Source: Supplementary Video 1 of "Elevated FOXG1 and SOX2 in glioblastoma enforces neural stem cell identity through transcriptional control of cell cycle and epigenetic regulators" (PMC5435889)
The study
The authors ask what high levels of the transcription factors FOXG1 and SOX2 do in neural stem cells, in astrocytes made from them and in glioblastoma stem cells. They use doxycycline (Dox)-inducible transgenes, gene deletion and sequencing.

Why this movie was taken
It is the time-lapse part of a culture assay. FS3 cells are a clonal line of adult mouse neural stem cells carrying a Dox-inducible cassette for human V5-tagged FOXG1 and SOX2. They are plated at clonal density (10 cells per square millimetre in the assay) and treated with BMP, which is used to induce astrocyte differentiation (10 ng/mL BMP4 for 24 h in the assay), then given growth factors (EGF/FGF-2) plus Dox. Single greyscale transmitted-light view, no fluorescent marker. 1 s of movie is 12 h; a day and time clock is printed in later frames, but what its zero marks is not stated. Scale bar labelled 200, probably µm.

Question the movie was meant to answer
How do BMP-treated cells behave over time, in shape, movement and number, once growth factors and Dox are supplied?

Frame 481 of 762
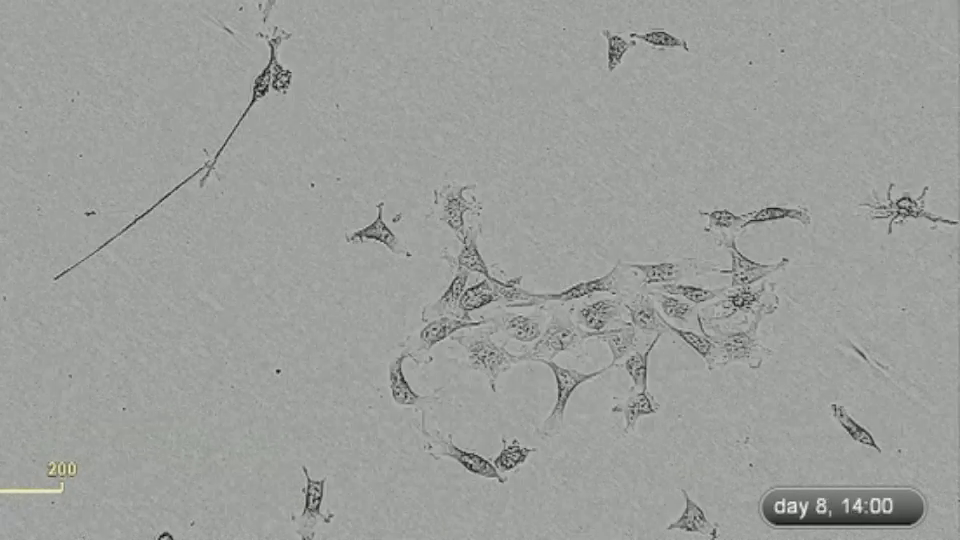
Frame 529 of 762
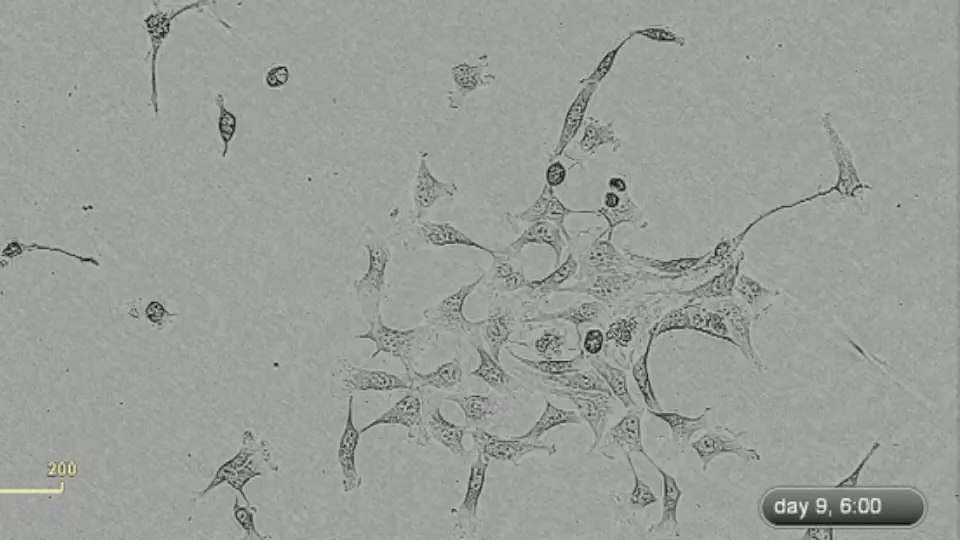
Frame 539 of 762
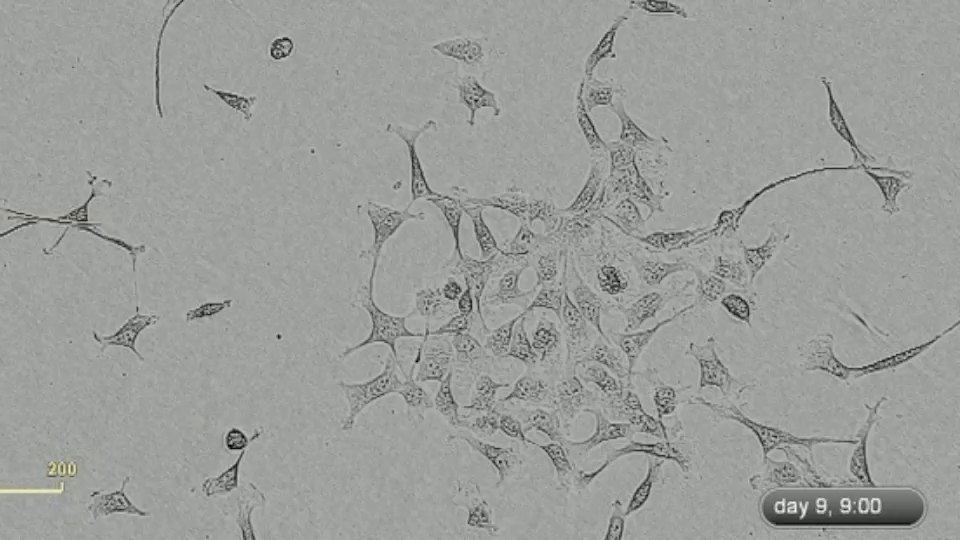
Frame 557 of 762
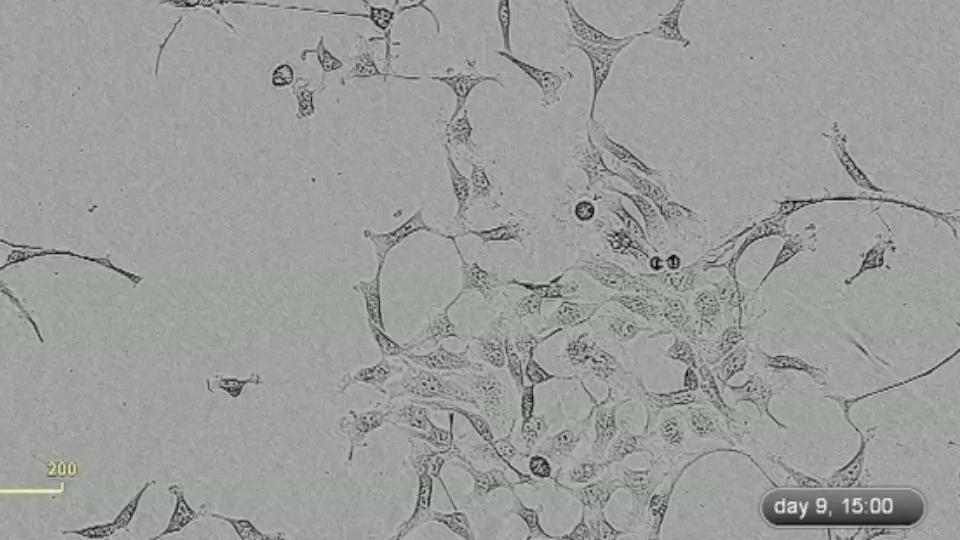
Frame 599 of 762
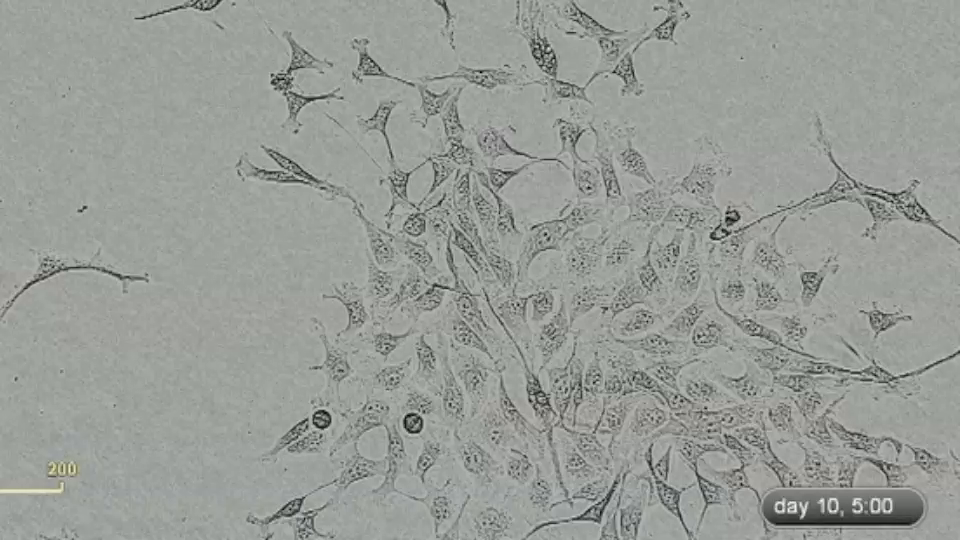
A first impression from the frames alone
Granule-filled cells precede a vesicle-filled cell, suggesting a stepwise route within the growing colony. Frames: a cell with a dark granular centre is present at 457-500, two are side by side at 522-529, and one can be followed plausibly to the upper edge at 565-587. A granular cell moves back inward by 630-643, where clear vesicles appear, and it stays undivided. More large granular-centred cells are seen in the close-ups at 683, 695 and 717. Inference: granules may enlarge or fuse into vesicles in cells that leave the cycle, so vacuolation would be a late stage of a state arising among dividing neighbours. Outside work cited in the summary links FOXG1-FOXO6 to macropinocytic vacuoles in EdU-negative cells, but that link is untested here. Stress, senescence, or multiple nuclei remain possible.

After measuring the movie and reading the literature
An undividing granular cell slowly forms small vesicles
In one colony of neural stem cells, one granular cell was never seen to divide over four days of viewing and its granules gave way to small clear bubbles, but a second granular cell did not do this over a shorter time, and the cell full of large bubbles was a different cell that came from outside the frame.

No organelle, cell-cycle or DNA stain and no no-Dox movie exists here, so cause and mechanism are untested. What can be judged is the sequence of shapes, in one movie.

The first reader proposed that granule-filled cells precede a vesicle-filled cell. A granule-to-vesicle change is seen in 1 of 2 granular cells followed, but it does not lead to the vesicle-filled cell.

The positive cell, G, was located hourly in 101 frames from 439 to 761, with about 6 h beyond the top edge, when identity rests on resemblance. No division was seen in about 100 h of viewing, while neighbours divided beside it. G starts flat and ragged with a compact dark core; this becomes a rosette of granules by about 520, a cluster of small bodies by about 560-600, and shows distinct clear vesicles from about 635. Its largest ring-bounded profile rises from a median radius of 3.5 px to 5-5.5 px, while ordinary cells show no rise. Against steady enlargement, there is no significant rise before 541, none after 623, and a slight fall at the end.

The other followed cell, G2, shows no rise over 509-571 (rho 0.11, p=0.64). Its track ends before G's main change, so it neither repeats nor firmly contradicts G.

The large-vesicle cell, V, is in the picture by 623 and already vacuolated, with G elsewhere in the same frame. Some 'additional' granular cells at 683-717 are G itself.

Origin among dividing neighbours is doubtful. G most plausibly joined the colony at about 365-371 as a migrant from the lower right, though several links are ambiguous. Early G resembles the undivided cell at the right and the no-Dox 168 h cells of Fig. S3B, which lack clear vesicles. I favour, at about even odds, a BMP-treated cell that did not resume division and accumulated endosomal or lysosomal material; BMP4-quiescent neural stem cells expand their lysosomes (PMC6884460). Senescence or polyploidy remains open.

The nearest paper, PMC11625887, made vacuoles by forced FOXO6 within 10-11 h and saw none with FOXG1 overexpression, so that route is weak for G.

The source paper does not mention these cells and its figures of this assay do not point them out. What is left as new is one cell's time course. LAMP1, dextran, EdU and DNA staining at days 8-12, with and without Dox, and tracking from plating would decide.

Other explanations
1. Colony-born cell that exits the cycle and vacuolates (first reader): about 20%. For: G lies in the colony from about 371. Against: likely immigrant origin, itself uncertain.
2. FOXG1-FOXO6 macropinocytosis: about 10%. For: forced FOXO6 makes large vacuoles in EdU-negative cells. Against: those formed within 10-11 h of Dox, G takes days, and PMC11625887 says vacuolisation was not observed on FOXG1 overexpression. Untested here; G also carries SOX2.
3. Senescent, polyploid or multinucleate cell: about 20-25%, overlapping with the best explanation. For: large, flat, undivided. Against: nuclei and DNA content cannot be read, so no direct test.
4. Uptake of dead cells or debris, or lipid droplets: about 10%, overlapping. For: small dark debris present. Against: no engulfment seen in G.
5. Imaging artefact: under 5%. Against: ordinary cells show no rise.
6. G is an earlier stage of the same cell as V: excluded, both are in view from 623. Whether V passed through a granular stage out of frame is untestable.

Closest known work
Nearest, PMC11625887 (opened): same group and BMP4 assay. Forced FOXO6 gives large acidic macropinocytic vacuoles in adult mouse neural stem cells; vacuolated cells are EdU-negative and survive. Same: vacuolated, apparently non-cycling, surviving cells. Differs: forced FOXO6, onset in 10-11 h, none reported with FOXG1 alone. What is left as new: one hourly record of a granular cell gaining small vesicles over days under FOXG1/SOX2.
PMC6884460 (opened in passages): BMP4-quiescent neural stem cells have more lysosomal content and activity. Same: BMP-arrested cells with expanded lysosomes. Differs: no Dox transgene, and no single-cell granule-to-vesicle sequence in the passages read.
PMC4633175 (not opened; abstract): SOX2 reprogramming to neural stem cells compromised by senescence. Lead only.
PMC3903639 (not opened; abstract): irradiated neural stem cells become senescent and astrocytic. Lead only.

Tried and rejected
Automatic texture-maximum tracking jumped to mitotic cells and was replaced by hand-anchored hourly positions. Blob scale picked up fine grain. The closed-ring measure found V's large vesicles and was checked on ordinary cells and G2. Texture rank is not specific: mitotic cells score as high. G's earliest ancestry is ambiguous. 'Steady enlargement' was dropped for a rise then plateau. Absolute sizes were dropped because the bar is cropped. Frames 541-595 were mis-centred in a check and corrected in a check. G2 after 571 and other late granular cells were left open in the crowded sheet.

